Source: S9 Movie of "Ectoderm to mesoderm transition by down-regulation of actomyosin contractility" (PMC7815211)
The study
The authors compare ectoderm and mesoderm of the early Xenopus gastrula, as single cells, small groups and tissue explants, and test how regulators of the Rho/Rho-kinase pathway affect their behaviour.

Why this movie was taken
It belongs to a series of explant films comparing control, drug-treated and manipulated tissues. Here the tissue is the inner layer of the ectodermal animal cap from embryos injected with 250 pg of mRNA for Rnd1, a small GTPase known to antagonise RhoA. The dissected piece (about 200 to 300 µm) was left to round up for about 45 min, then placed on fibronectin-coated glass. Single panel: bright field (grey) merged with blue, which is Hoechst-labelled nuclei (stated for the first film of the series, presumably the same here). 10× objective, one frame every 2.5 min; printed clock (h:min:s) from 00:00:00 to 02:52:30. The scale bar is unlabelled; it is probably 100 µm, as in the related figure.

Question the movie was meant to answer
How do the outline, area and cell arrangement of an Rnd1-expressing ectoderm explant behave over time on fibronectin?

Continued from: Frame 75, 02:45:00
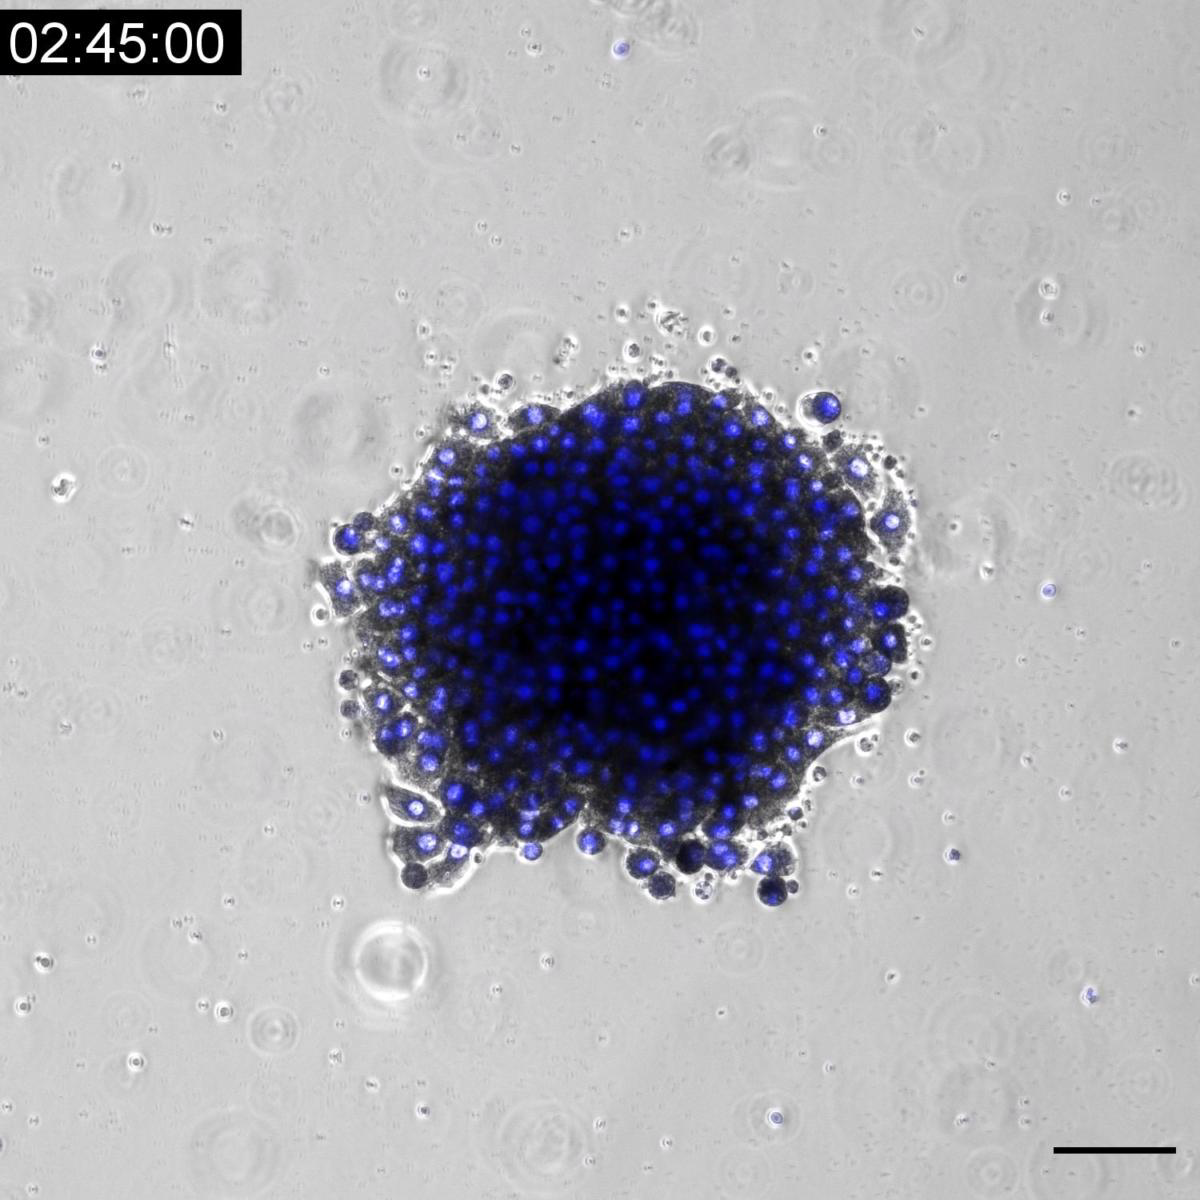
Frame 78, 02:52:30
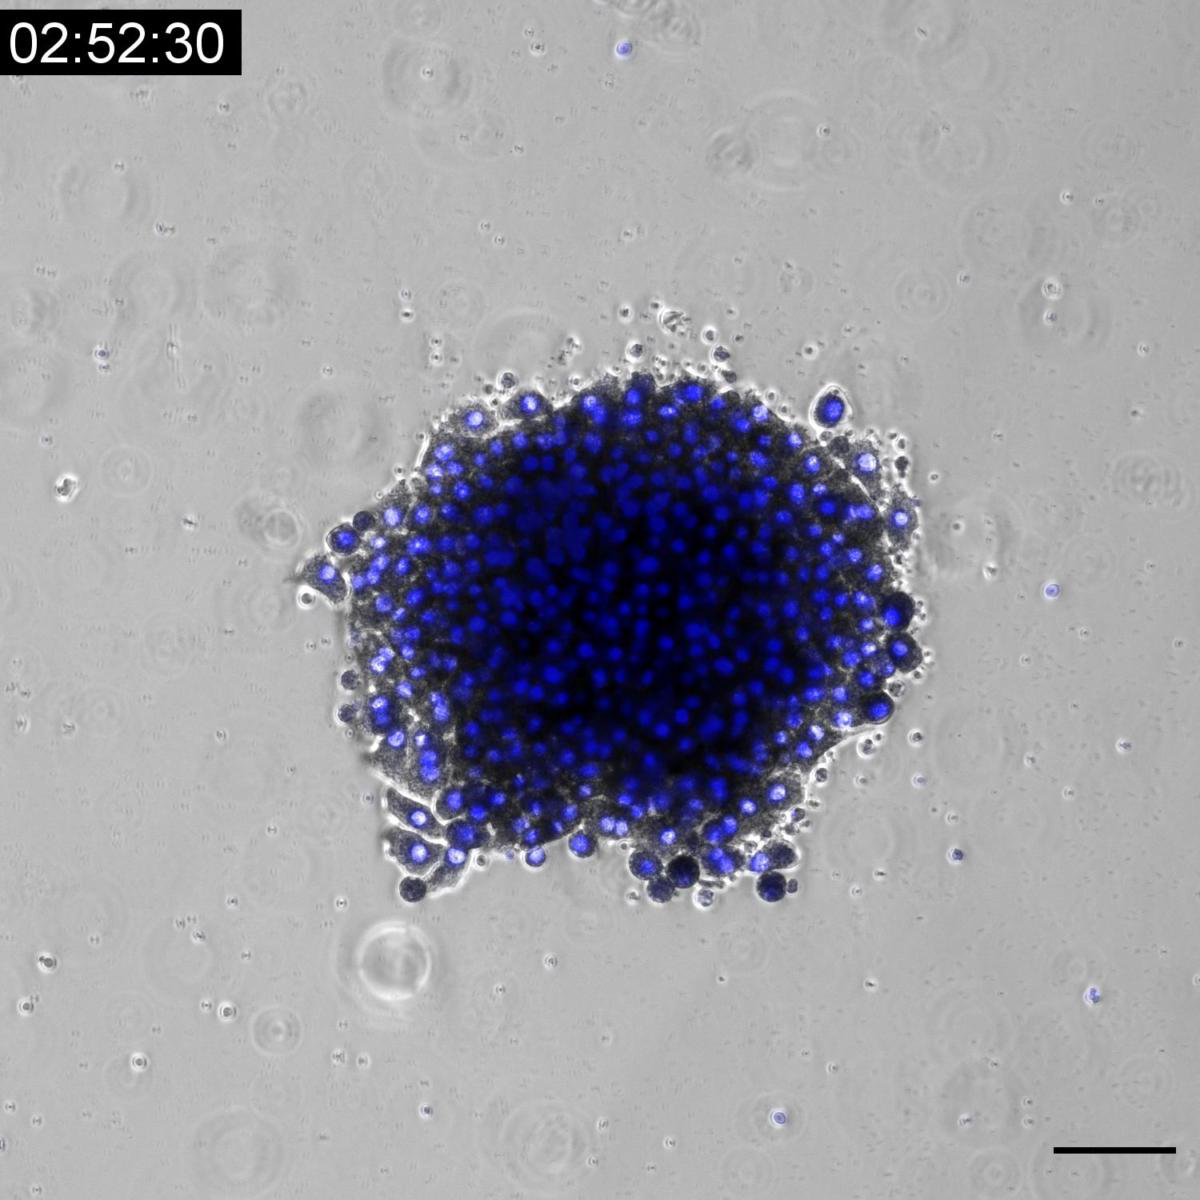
The explant is still spreading when the film ends, through rim cells flattening and crawling while the bulk holds together. Projected area gains only about 5% in 7.5 min, but a cell on the flank opposite the loose cells moves out by roughly 15 µm, nucleus included, and narrows toward its outer end, as if pulling itself along the fibronectin. The upper margin, until now the slowest, turns from a smooth, dark edge to a grainy rim with distinct nuclei, so thinning has probably reached it. The round cell beside the upper shoulder elongates, so it is probably alive and deformable rather than dying.

At the lower corner, tapered cells lie side by side, separated by clefts but still joined to the tissue. The larger cleft between this lobe and the wedge group is still open at 2:47:30, but its inner end then moves outward by about 15 µm and a round cell sits in its mouth by 2:52:30, so the edge there is rejoining rather than tearing apart.

Reduced RhoA-driven tension could explain this late, partial loosening around a cohesive, multilayered core; only comparison with controls can test that.

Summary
The explant is a cohesive mass of ectoderm cells whose behaviour on fibronectin reflects a balance: cell–cell adhesion and cortical tension keep it compact, while integrin grip would flatten and spread it. Rnd1 is expected to weaken the tension by antagonising RhoA, but tension, adhesion and Rnd1 activity were not measured here. The tissue first behaved as if tension dominated: it absorbed a protruding knob, smoothed and shrank by about a tenth by 0:22:30, then held nearly steady. Area began to creep up at about 0:50–0:55, with a brief retreat of the lower margin at 1:05. From about 1:12:30 to 1:25 nearly the whole margin advanced, and the area kept growing to the end. The rim became translucent and its nuclei distinct, probably because it thinned. A marginal cell stretched into a wedge at 1:30–1:35, then from about 1:57:30 to 2:22:30 crawled along the edge with a broad front and a tail that retracted. From about 2:07 other rim cells became separately outlined, some tapering as if crawling. At 2:52:30 the explant was still spreading around an opaque, multilayered, cohesive core.

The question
The Rnd1-expressing explant first compacts, then spreads. Its area roughly doubles, from a near-round compact mass (1:02:30) to a broad, irregular one with lobes and tapered cells (2:52:30). Spreading is established by 1:25:00 and advanced by 2:00:00. Cells begin tightly packed; later the rim probably thins and loosens into individually outlined cells, while the centre stays multilayered and only a few cells leave. The number of visible nuclei also about doubles, from roughly 130 to 310, at a nearly constant spacing. The enlarged outline is therefore filled with cells, probably from deeper layers, rather than by the same cells stretching; division may add some.

The sister films show what this movie alone cannot. The wild-type ectoderm explant also rounds up and shrinks by more than a tenth, but regains less than a tenth by the end and stays compact, with only small late protrusions. The explant treated with the Rho-kinase inhibitor Y27632 doubles its area much as the Rnd1 one does, with a more even, scalloped rim. So early compaction is not peculiar to Rnd1, whereas spreading is, and it resembles loss of Rho-kinase activity. This supports the idea that Rnd1 releases spreading by lowering contractility, but each condition was seen in one film, and RhoA activity was not reported.

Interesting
1. Spreading becomes established only more than an hour into the film. Integrin adhesions may need time to mature, or Rnd1 activity may build up. The Y27632 explant also expands only after about 50–60 min, although it needs no Rnd1, which favours a general delay of ectoderm; the control mesoderm explant was already expanding by about 0:30–0:40. The delay is clear, its cause unknown. Replating explants after different waiting times, with live adhesion and RhoA reporters, could separate these.

2. The rim changes from a coherent edge to individual cells only after prolonged spreading. Traction on fibronectin may strain contacts already weakened by Rnd1; in other work, Rnd1 acts downstream of FLRT3 and Unc5B in causing loss of adhesion between Xenopus cells, and is thought to act by antagonising RhoA and disrupting cortical actin [PMC2683942, PMC2791867]. In the sister films the rim scatters far more with Shirin and stays more continuous with Y27632, so loosening and spreading are separable. The sequence is clear, the mechanism a guess. Traction microscopy with cadherin imaging, or varied fibronectin density, could test it. Confocal stacks would show whether the extra visible nuclei belong to deep cells that intercalate downward or only come into view as the tissue thins.

3. Surface cells differ: many stay round while neighbours flatten, and one beside the upper shoulder elongated late. Uneven mRNA inheritance or dissection damage could explain this. I am moderately sure of the difference, unsure of its cause. Tagged Rnd1 plus a viability dye would help decide.

